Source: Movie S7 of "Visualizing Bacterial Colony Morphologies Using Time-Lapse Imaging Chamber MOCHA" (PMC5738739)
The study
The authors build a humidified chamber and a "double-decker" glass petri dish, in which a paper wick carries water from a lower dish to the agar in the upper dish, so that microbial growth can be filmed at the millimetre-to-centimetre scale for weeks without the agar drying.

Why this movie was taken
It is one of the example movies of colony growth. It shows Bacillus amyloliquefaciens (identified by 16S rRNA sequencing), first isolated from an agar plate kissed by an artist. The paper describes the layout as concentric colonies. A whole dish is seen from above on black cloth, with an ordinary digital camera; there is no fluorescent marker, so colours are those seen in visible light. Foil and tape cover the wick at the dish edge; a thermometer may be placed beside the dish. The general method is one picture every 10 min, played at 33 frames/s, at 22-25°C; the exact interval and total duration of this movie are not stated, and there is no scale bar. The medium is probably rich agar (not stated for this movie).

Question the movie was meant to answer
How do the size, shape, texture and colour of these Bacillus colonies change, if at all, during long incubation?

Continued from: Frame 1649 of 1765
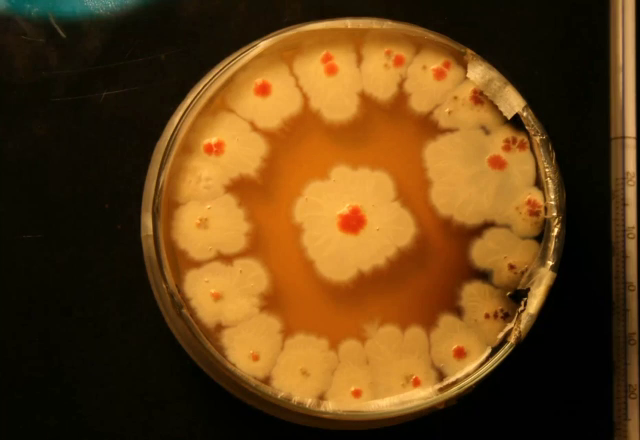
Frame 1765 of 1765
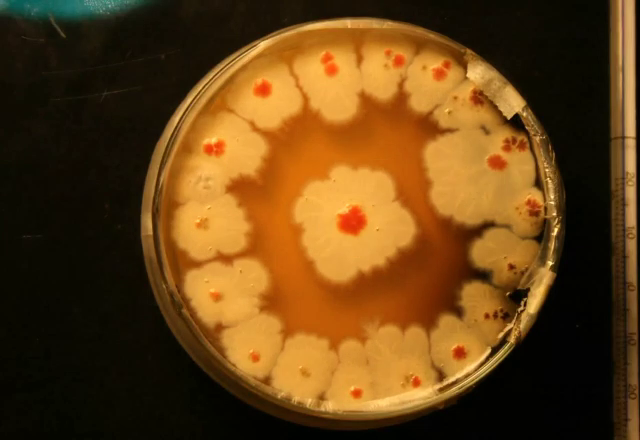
The biofilms end the movie with fixed borders and slow residual change inside them. Over about 19 hours at a 10-minute interval, the central colony, the fan and the feathery fringe keep their outlines. The central patch gains only a few percent, while specks in two lower-left colonies still enlarge and none shrinks clearly. The small left-hand colony puckers further and its middle grows paler, while its neighbours keep their surface. The agar beside the wick also keeps darkening, so drying or thinning may affect that side even though the patches hold their size. Their nature, fluid or fixed pigment, stays open.

These colonies did most of their spreading in roughly the first three of about twelve days at that interval, then changed inside borders. Bare agar still separates the centre from the ring, so space alone did not stop them. *B. subtilis* biofilms also stop with free agar around them, when secreted pulcherriminic acid strips iron from the medium, and some of their cells stay metabolically active for days afterwards (PMC6613138). The same could apply here, as could a shared food supply drained beneath the gap. Many cells may be spores, but this view cannot show it.

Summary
*Bacillus amyloliquefaciens* colonies spread at their rims while older cells settle into matrix-bound biofilm. Times assume 10-minute intervals. The central founder showed no clear growth at 40 minutes. By about 26 hours (frame 157), it and a ring of probably inoculated colonies had become wrinkled biofilms, and one colony by the wick had sent out a fan. Rims advanced quickly until about 50 hours (frame 301), then slowed together, probably because food or iron ran down or inhibitory products built up. The ridges probably formed as growing sheets buckled against the agar. From about 3 to 5 days, the folds levelled, first in the central core and then outward, leaving low ridges. Tinted patches followed, mostly in older interiors, and appeared in lagging colonies over later days. By 10 to 12 days borders were fixed, but young patches still grew slowly and one left-hand colony puckered. The cells' final state, whether spores, dead or slowly active, cannot be seen.

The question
The movie answers this clearly for visible form, and partly for cause. Size grew early: the central spot became a broad colony by frame 301, widened by roughly a quarter by frame 725, then held to frame 1765. Shape went from a spot to a lobed sheet, with one fan and a tiny fringe, and these outlines then persisted. Texture went from smooth discs to dense folds (frames 157 to 301) to a nearly level sheet with low ridges (725 onward), with new folds in one small left-hand colony after about frame 1421. Colour stayed pale except for orange-red patches, first distinct near frame 600, stronger at 1205 and still growing in late colonies to 1765; wick-side colonies also darkened. Haze and warm lighting limit fine comparisons, and absolute size and timing are uncertain.

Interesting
1. Tinted patches start as points and become rounded, petal-divided clusters. The central one gained about a tenth in area from frame 1205 to 1421 and again to 1637, and late ones grew faster. They could be fluid from lysing cells, or pigment. *B. subtilis* deposits pulcherrimin in a halo around the biofilm, or within it when iron is plentiful (PMC6613138), and a *B. velezensis* strain makes an extracellular orange-red pigment (PMC13298460). I am sure they belong to the colonies, but not of their nature. Sample them for spectra, iron, live cells and spores, and section the sheet.

2. Folds level from the centre outward without the rim retreating. In *B. subtilis*, poly-γ-glutamate draws in water and exopolysaccharide makes the sheet elastic; colonies with the first but not the second are thick, smooth and glistening (PMC12934947). Slime may thus fill the valleys, or the elastic matrix may loosen. I am confident of the order, not the mechanism. Track height by profilometry, and compare mutants lacking poly-γ-glutamate or autolysins.

3. Colonies stop with bare agar between centre and ring. Agar dims across the dish while they spread, but after about frame 981 it keeps darkening only beside the wick, where a dark gap also opens. The late darkening is therefore probably local thinning, drying or concentration of solutes, and not the cause of the earlier arrest. Iron capture or food loss could explain the arrest. I am confident of the arrest and of the late local darkening, unsure of their causes. Test fresh cells on the gap agar, add iron or nutrients, and film an uninoculated dish.

